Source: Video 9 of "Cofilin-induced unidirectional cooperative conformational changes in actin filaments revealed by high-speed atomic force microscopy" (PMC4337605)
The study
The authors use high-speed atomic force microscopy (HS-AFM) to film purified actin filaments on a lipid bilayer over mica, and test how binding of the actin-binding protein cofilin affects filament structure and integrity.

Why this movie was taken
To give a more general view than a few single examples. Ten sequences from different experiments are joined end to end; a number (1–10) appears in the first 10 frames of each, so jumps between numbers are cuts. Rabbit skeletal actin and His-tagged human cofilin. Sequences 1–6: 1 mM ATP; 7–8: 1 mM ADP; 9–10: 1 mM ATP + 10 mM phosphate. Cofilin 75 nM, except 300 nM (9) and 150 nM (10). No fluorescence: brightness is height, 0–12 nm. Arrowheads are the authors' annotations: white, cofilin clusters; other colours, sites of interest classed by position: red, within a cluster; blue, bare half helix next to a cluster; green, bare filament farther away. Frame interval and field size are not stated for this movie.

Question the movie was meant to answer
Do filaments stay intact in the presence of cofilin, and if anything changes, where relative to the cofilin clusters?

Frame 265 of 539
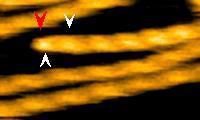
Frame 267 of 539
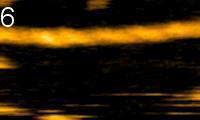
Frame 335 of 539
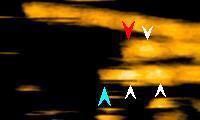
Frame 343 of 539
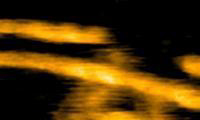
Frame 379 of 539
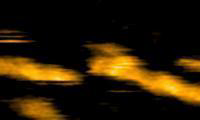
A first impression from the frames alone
After severing, the nearest crest repeatedly sits farther from the break than its earlier marks predict. Seen, from the arrowheads: in sequences 7 (lower filament), 8 and second-field 9, the marked crest next to the break lies roughly a third to a half of a half helix farther from the surviving end than it lay from the marked site beforehand. In sequence 5, after the break, the spacing between the tip mark and the next mark grows from 246 to 262. In sequence 10 the nearest marked crest moves toward the distant cluster. Inference: a cut end is free to rotate, so stored cofilin overtwist may relax and shift the crest phase. That would give a readout of torsional stress. Plain alternatives are breaks that fell beyond the arrow, sliding plus drift, or untracked annotations.

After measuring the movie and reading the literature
Crest shifts at cut ends lack one cause
After cofilin cuts an actin filament, the bumps near the new end shifted in some of five re-measured sequences, but the five did not behave alike, and unwinding of the cut end could be neither shown nor excluded.

When cofilin cuts a filament on a surface, the cut end might spin and release stored twist; crests would then shift, most near the end. Missing tests come first. No cofilin-free break was measured, drift could be only partly corrected, and no fixed subunit marks the filament, so sliding and uniform rotation cannot be separated. The cause therefore stays untested.

What is seen is that five cited sequences do not share one behaviour. In 1 of 5, the second field of 9, the crests barely move and the site arrow was moved instead. In 1 of 5, sequence 7, crests of both filaments shift together by roughly 7-12 px, with debris and a third filament moving part of that. I favour sliding plus drift. Against it, both ends lie near the original marks, as rotation without sliding would give. In 1 of 5, sequence 8, no crest can be identified afterwards. In 1 of 5, sequence 10, the proximal crest moves about 5 px, about 3 px relative to the distant cluster, in a decaying pattern compatible with rotation, but the end retreats more and the crest finishes nearer to it.

In 1 of 5, sequence 5, a bare half helix clearly shortens from about 38-40 to 32-33 px while distal spacings hold. The main step comes about ten frames after the break. Its new length approaches cluster pitch, so cofilin binding or spread of the short pitch is my inference; the height rise there is only modest.

Video 6, the only other movie measured, speaks both ways at its first break. On the left a crest becomes tall and then shifts, mostly before the cut, on a fragment that already had a free end; the gap is noisy and rebounds briefly. On the right a crest moves 5-6 px away at the cut, and no distal crest tells rotation from sliding or erosion. Synthetic twist is recovered correctly, so a large gradient would have been measurable where crests are clear.

The source paper, in the passages read, reports shortened pitch, its spread and possible passive untwisting, and PMC11296705 shows that surface constraint on twisting inhibits cofilin binding. Neither, in those passages, compares crests across a cut. Figure 6 and its supplement 1 show no such comparison. A repeated torsional readout is not shown; it remains possible in at most two of the five sequences by spacing, and is not excluded in sequence 7.

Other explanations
1. Torsional relaxation at the new free end (about 12% as a real contributor). For: shift largest next to the end in 5 and 10; decaying window shifts in 10; ends near the original marks in 7; right-side crest in Video 6 moves 5-6 px at the break; the paper says surface resistance to rotation could produce passive untwisting, whose release would shorten a bare half helix as in 5. Against: 9b shows none; the step in 5 is delayed; no gradient in 7; the left-side shift in Video 6 begins before the break and that fragment already shows a free end from about frame 80.

2. Axial sliding plus drift: favoured for 7 (debris moves too), but not separated from uniform rotation released outside the field. About 2 px in 10.

3. Arrow re-placement: shown in 9b; possible in 8. Marks in 7 may also have been placed from the later end position (inference).

4. End erosion, loss of cofilin or tip shape: likely in 10, where the bright crest at 63 px is gone from the right fragment after about frame 525 and the end retreats; also possible on the right side in Video 6.

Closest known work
PMC4337605 (source, opened in passages): pitch shortening, its spread into bare neighbours, growth, and possible passive untwisting on a resisting surface. What it lacks, in what I read, is a before-and-after crest comparison at a cut.

PMC11296705 (opened in passages; nearest later paper): same method; shortened bare half helix beside clusters; suppressing torsional motion by stronger lipid attachment inhibits cofilin binding. It does not, in those passages, measure twist release at a cut. Left as new would be only that release, which is not shown here.

PMC7961102 (search opening only): fast and slow severing boundaries.

A recalled paper on torsional stress in cross-linked filaments boosting severing was not found by title search; untested lead.

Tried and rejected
Fixed-guide kymographs mis-tracked and were replaced by path tracking with perpendicular averaging. Sequence 8 was dropped as unmeasurable. In sequence 10 the +7.5 px window shift is reported but averaged peaks (+5 px) are preferred, since correlations at the proximal window are mostly 0.72-0.91 after frame 527. 2D matches at the 16 px limit in sequence 7 were not used. The Video 6 right-side crest was searched only in 168-184 px, while the authors' mark goes farther, so its shift may be underestimated. My first draft called the cut-triggered reading unsupported overall and left out this crest; that was too strong. No correction for scan-line distortion.

